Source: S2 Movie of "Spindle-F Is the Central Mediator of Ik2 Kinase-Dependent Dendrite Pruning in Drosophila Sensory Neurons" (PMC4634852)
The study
During metamorphosis, certain Drosophila sensory neurons (class IV dendritic arborization, C4da, neurons) lose their larval dendrites but keep their axons. In the dorsal C4da neuron, ddaC, severing of the proximal dendrites starts at 4-6 h after puparium formation (APF). The authors study the coiled-coil protein Spindle-F (Spn-F), the kinase Ik2 and the microtubule motor dynein in this process.

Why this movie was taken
To follow Spn-F in the same living ddaC neuron early in pupal life, before the dendrites are severed. Spn-F tagged with GFP is expressed in C4da neurons with ppk-GAL4; no other treatment or mutation is stated. Single panel, greyscale: white is Spn-F-GFP signal; there is no separate marker of cell outline. Laser scanning confocal imaging of the intact animal, dorsal side up. The printed clock (h:min APF) runs from 0:30 to 1:35; about 14 distinct images, so roughly 5 min apart (inferred). No scale bar is given.

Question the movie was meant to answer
Where is Spn-F-GFP in the neuron during this period, and does its distribution change over time?

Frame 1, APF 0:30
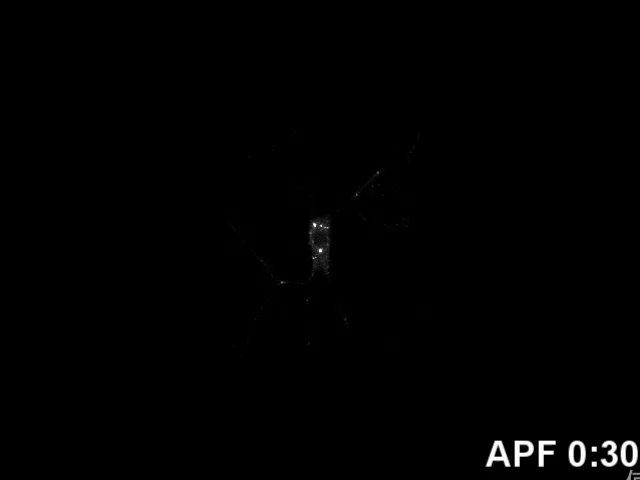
The ddaC neuron is a sensory cell lying under the larval body wall, with a soma, branched dendrites that spread under the epidermis, and one axon running to the central nervous system. From other work, the ecdysone pulse at pupariation makes it cut off its dendrites while sparing the axon, and the kinase Ik2 is needed for that severing. Spn-F binds Ik2 and, in other fly cells, links it to dynein, which walks toward microtubule minus ends. In da neuron dendrites most minus ends point away from the soma, so dynein could in principle carry Spn-F outward. The movie asks whether Spn-F is moved before any cut is made.

At 0:30 APF, hours before severing is due, Spn-F is concentrated in a few bright puncta in the soma, some clustered near one end and others on the far side of a darker oval that is probably the nucleus. A weaker, diffuse pool fills the cytoplasm around them. Fainter puncta lie along thin processes leaving both ends of the soma, so some Spn-F is already in the neurites. Most of these are probably dendrites, though without an outline marker the axon cannot be picked out, and gaps in signal do not mean broken branches. The puncta are probably protein assemblies or vesicle-associated Spn-F.

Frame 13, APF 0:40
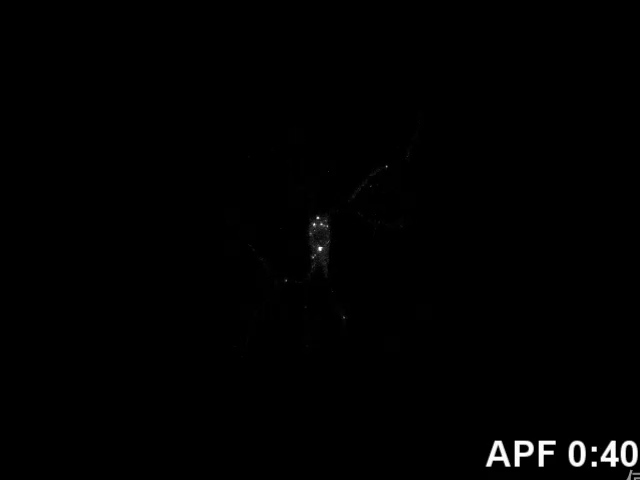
Spn-F assemblies in the soma are being rearranged over minutes, but the neuron has not yet shifted Spn-F as a whole from soma to dendrites. The largest punctum, on one side of the presumed nucleus, keeps its place and brightness for ten minutes, so it is probably held there. The cluster at the other end is less stable: its brightest member is dimmer by 0:40, and a separate punctum now sits closer to that end of the soma. Material may have moved or split off, although a slight focus change could also do this.

In the neurites, one distal punctum ends about half a soma width farther out, most of that by 0:35, while the large soma punctum stays put and the nearer bright punctum on the same process barely moves at first. Drift of the whole cell cannot produce that, so it could be a short outward motor run, or local stretching of the process. By 0:40 the nearer punctum is much dimmer or replaced by fainter ones, and a punctum on a process from the opposite end lies slightly nearer the soma. The shifts therefore have no common direction and do not yet show dynein-driven export.

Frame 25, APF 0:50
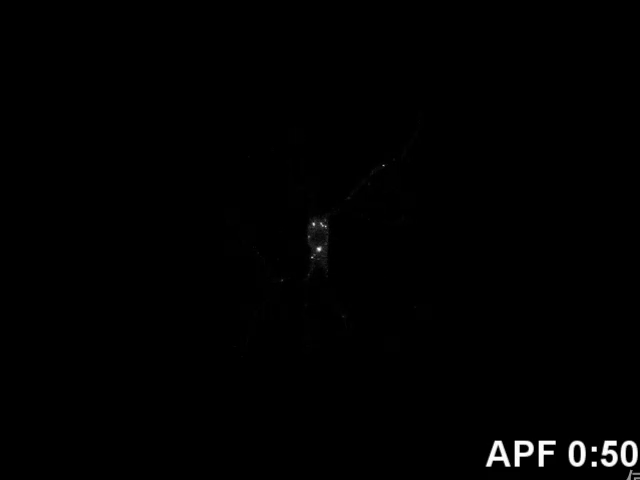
Spn-F assemblies are still being exchanged or repositioned, but most of the bright signal stays in the soma, so ddaC has not yet undergone a cell-wide redistribution. The punctum at the end of the soma at 0:40 is gone by 0:45 and does not return, while its neighbours in that cluster persist. It may have merged, dispersed, entered a neurite or left the focal plane. A punctum on the proximal part of the process leaving that end sits slightly nearer the soma at 0:45, but that stretch already carried puncta at 0:30, so it need not be the missing one and does not show export. The large punctum beside the presumed nucleus barely moves, which supports the idea that it is anchored.

Distal puncta again give no common outward direction: one ends farther from the soma and another nearer, both displaced the same way, so tissue movement is a likely cause. Between 0:45 and 0:50 the detectable neurite signal falls by about half, in branches from both ends, with no gain in the soma. Loss in separate branches at once is better explained by focus, or by weak signal falling below detection, than by retrieval or severing.

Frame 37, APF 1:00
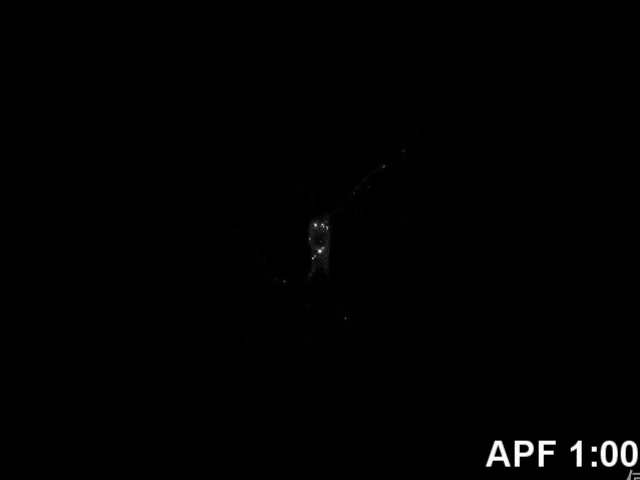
Spn-F assemblies still sit mainly in the soma, but one may now be moving outward along a neurite. On the process leaving the soma end with the cluster, a faint proximal punctum keeps its spacing from the bright distal punctum until 0:55, then appears closer to it by 1:00. The soma and the distal puncta on different processes end this interval displaced the same way, so the tissue has drifted, but drift cannot close that gap. The spacing between puncta on this process had widened earlier, between 0:30 and 0:45, so this looks more like a reversal than the start of steady traffic. If this is one particle, and if the process is a dendrite, an outward step fits dynein walking toward distal minus ends. A kinesin, local shortening of the process, or a different punctum coming into focus remains possible.

Beside the nucleus, the large punctum persists but gains a small satellite on its nuclear side, hinted at by 0:55 and clearer by 1:00. The anchored assembly is probably exchanging material, by either shedding or capturing it. The soma pool shows only a slight decline and no clear depletion, so any export so far is small.

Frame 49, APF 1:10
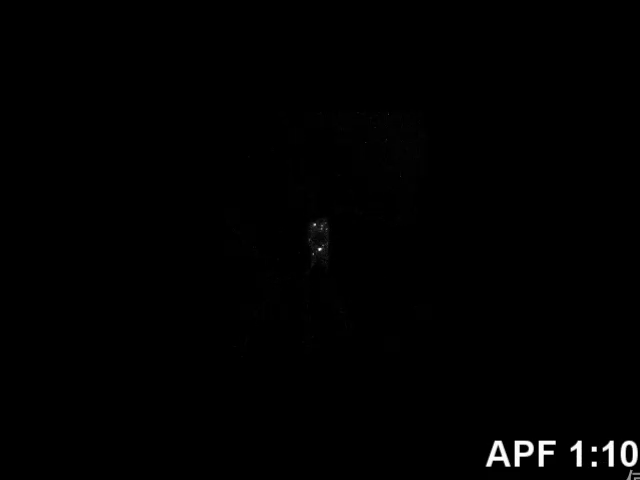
The main Spn-F assemblies stay in the soma, and ddaC gives no sign of a sustained outward flow over these ten minutes. The large punctum beside the presumed nucleus is still the brightest object at 1:10, as bright at its peak as at 1:05 and about forty minutes into the record, which strengthens the case that it is held there.

At 1:05 the faint and bright puncta on the process followed earlier are closer still, but from both sides: the near one sits farther out and the far one nearer the soma, while the soma is almost still. Their spacing is back to about that of the bright pair at 0:30. Short two-way runs or local shortening of the process would both do this, and neither gives net export.

Between 1:05 and 1:10 the diffuse soma pool loses about two fifths of its signal and nearly all neurite puncta fade together at both ends of the cell. The smaller puncta near the large one and part of the cluster across the nucleus dim in the same step, so their fading says little about their stability. Transport would be unlikely to empty separate branches simultaneously without enriching the soma, so a change in the focal level is the likelier cause; this is neither retrieval nor severing.

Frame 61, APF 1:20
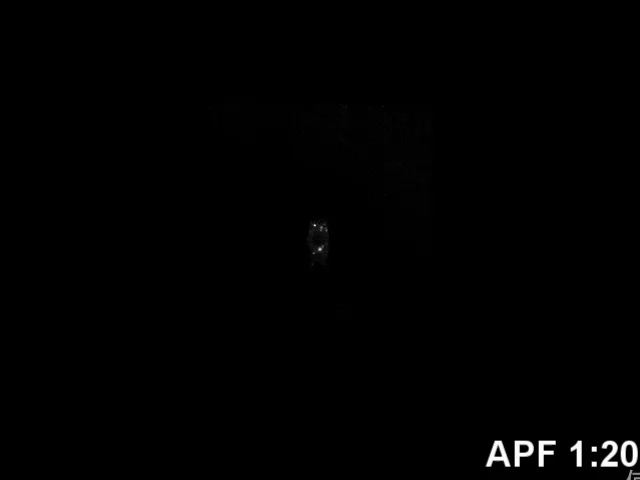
Spn-F stays mostly in the soma, and ddaC shows no net export over these ten minutes. A few neurite puncta return faintly at 1:15, on processes leaving the end of the soma nearest the large punctum, without any matching loss from the soma. This supports the earlier reading that a focus change hid them at 1:10. By 1:20 they are lost again from the branches at both ends, and the large punctum looks softer and dimmer, so focus is again the likely cause, perhaps with bleaching. The neurite pool therefore cannot be measured here.

Within the soma, the cluster across the presumed nucleus keeps nearly the same spacing between its members, and the large punctum keeps its place with small neighbours on both sides. Both groups are probably tethered, perhaps to organelles or the cytoskeleton, with only slow exchange. If dynein is to move Spn-F outward, the bulk of this pool has not yet been released to it.

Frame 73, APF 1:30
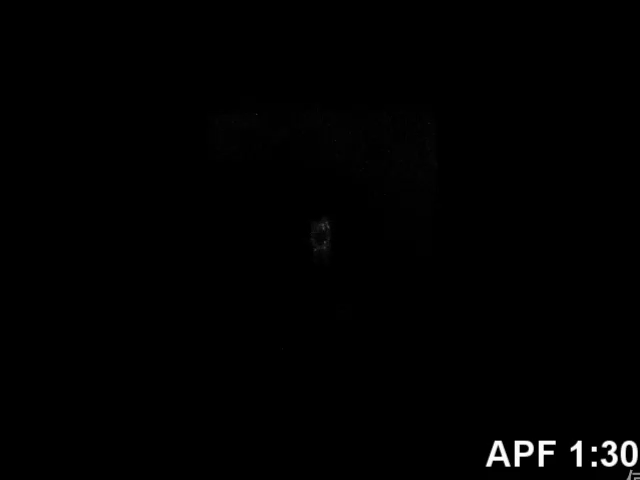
Spn-F's largest assemblies lose their prominence in the soma over these ten minutes, but ddaC shows no matching gain in its neurites. The large punctum beside the presumed nucleus, bright at 1:20, is only about half as bright by 1:25 and by 1:30 no longer stands out from the small puncta near it. Across the nucleus, the brightest member of the cluster also fades away, while its neighbours on one side persist. What remains is a weak, patchy rim of Spn-F around the nucleus.

This loss differs from the one at 1:10, because the puncta fall much more than their surroundings: the signal standing out as puncta drops by about four fifths, the diffuse pool by about a quarter. Even bleaching would dim both alike, so it cannot be the whole cause. The assemblies could be dispersing or releasing Spn-F into the cytoplasm, which would weaken the earlier idea of stable tethering. However, the diffuse pool does not rise, and the soma has shifted slightly, so the confocal plane may now be cutting a different level of the cell that misses the large puncta. With the neurites essentially invisible, this fall in soma signal cannot be counted as dynein-driven export, nor the missing branches as severing.

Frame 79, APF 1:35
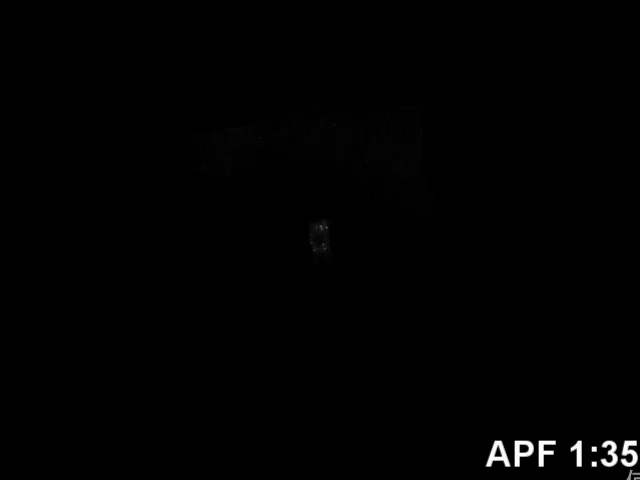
Spn-F still forms discrete assemblies in the ddaC soma at 1:35, and the neuron shows no shift of this pool into its neurites. Small puncta remain on opposite sides of the presumed nucleus, while the patchy rim that joined them at 1:30 is weaker. The large punctum has not regained its earlier prominence. Several of the remaining puncta are as sharp as the small ones seen earlier, so the image is not simply blurred. Either the large assemblies have broken up, or the soma, which has again shifted slightly, is being cut at a level that misses them; this single view cannot decide.

Over the 65 minutes recorded, the visible Spn-F stays mostly in the soma, as puncta in a diffuse pool, with a minor neurite pool that could be followed only in the earlier part. The puncta hold their share of the soma signal until 1:20 and make up a much smaller share by the end. Individual puncta moved or exchanged, but sustained dynein-driven export was not seen. The record ends more than two hours before severing is due, so a later redistribution, perhaps once Ik2 is active, is neither shown nor excluded here.

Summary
The ddaC neuron is preparing to discard its larval dendrites. In fly bristles Spn-F links the kinase Ik2 to dynein (PMC4510591), so its location may affect where this machinery can act. At 0:30 APF Spn-F is brightest in soma puncta on opposite sides of the presumed nucleus, within a diffuse pool that is dimmer but larger in total, and small puncta lie in neurites. Until about 1:05 individual puncta shift, vanish or gain neighbours. Puncta on one process separate and later close up again, with no net export. Between 1:05 and 1:10 neurite signal nearly vanishes and the diffuse soma pool drops by about two fifths, while the largest punctum keeps its peak brightness; a focus change is likely. After 1:20 the pattern differs: the puncta lose about four fifths of their signal by 1:30, the diffuse pool only a quarter. By 1:35 only small, weak puncta remain around the nucleus. The large assemblies have probably broken up, perhaps under Ik2 and dynein control, although a change in the level imaged could contribute. No severing is shown.

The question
Partly answered. Spn-F-GFP is mostly in the soma, as puncta and a diffuse pool, with a minor neurite pool seen best from 0:30 to 0:45. Its visible distribution does change: puncta hold a steady share of the soma signal until 1:20, then give way to small, weak ones. Bleaching alone cannot change that share. In the companion recording of another ddaC neuron with the same expression, from 0 to 2 h APF, soma puncta fade steadily while most of the diffuse pool and the neurite signal remain visible. Together the two cells favour redistribution from puncta to a dispersed state. This movie does not show where the protein goes, since neither the diffuse nor the neurite pool rises, and its change is abrupt and coincides with a small shift of the soma. Nothing here tests Ik2 or dynein.

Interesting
First, Spn-F puncta occupy two groups on opposite sides of the presumed nucleus, in both recorded cells. They may be docked on organelles such as Golgi, where microtubules start in fly neurons (PMC7394546), so that dynein could hold Spn-F near minus ends. The pattern is fairly sure until 1:20, its cause a guess. Co-imaging Golgi, endosome and nuclear markers would test it.

Second, the large punctum gains small neighbours by 1:00, still present at 1:20, before it fades. It may fragment as Spn-F self-association weakens, or capture smaller assemblies. Confidence is low to moderate. Photoconverting that punctum and taking rapid z-stacks, with and without Ik2 or dynein activity, would show the direction of exchange.

Third, puncta on one process move apart by 0:45 and together again by 1:05, without matching movement of the soma. Spn-F particles may shuttle both ways, or the process may stretch and shorten; particle identity is uncertain at five-minute intervals, so confidence is low. Imaging every second with a co-expressed membrane marker would separate the two.

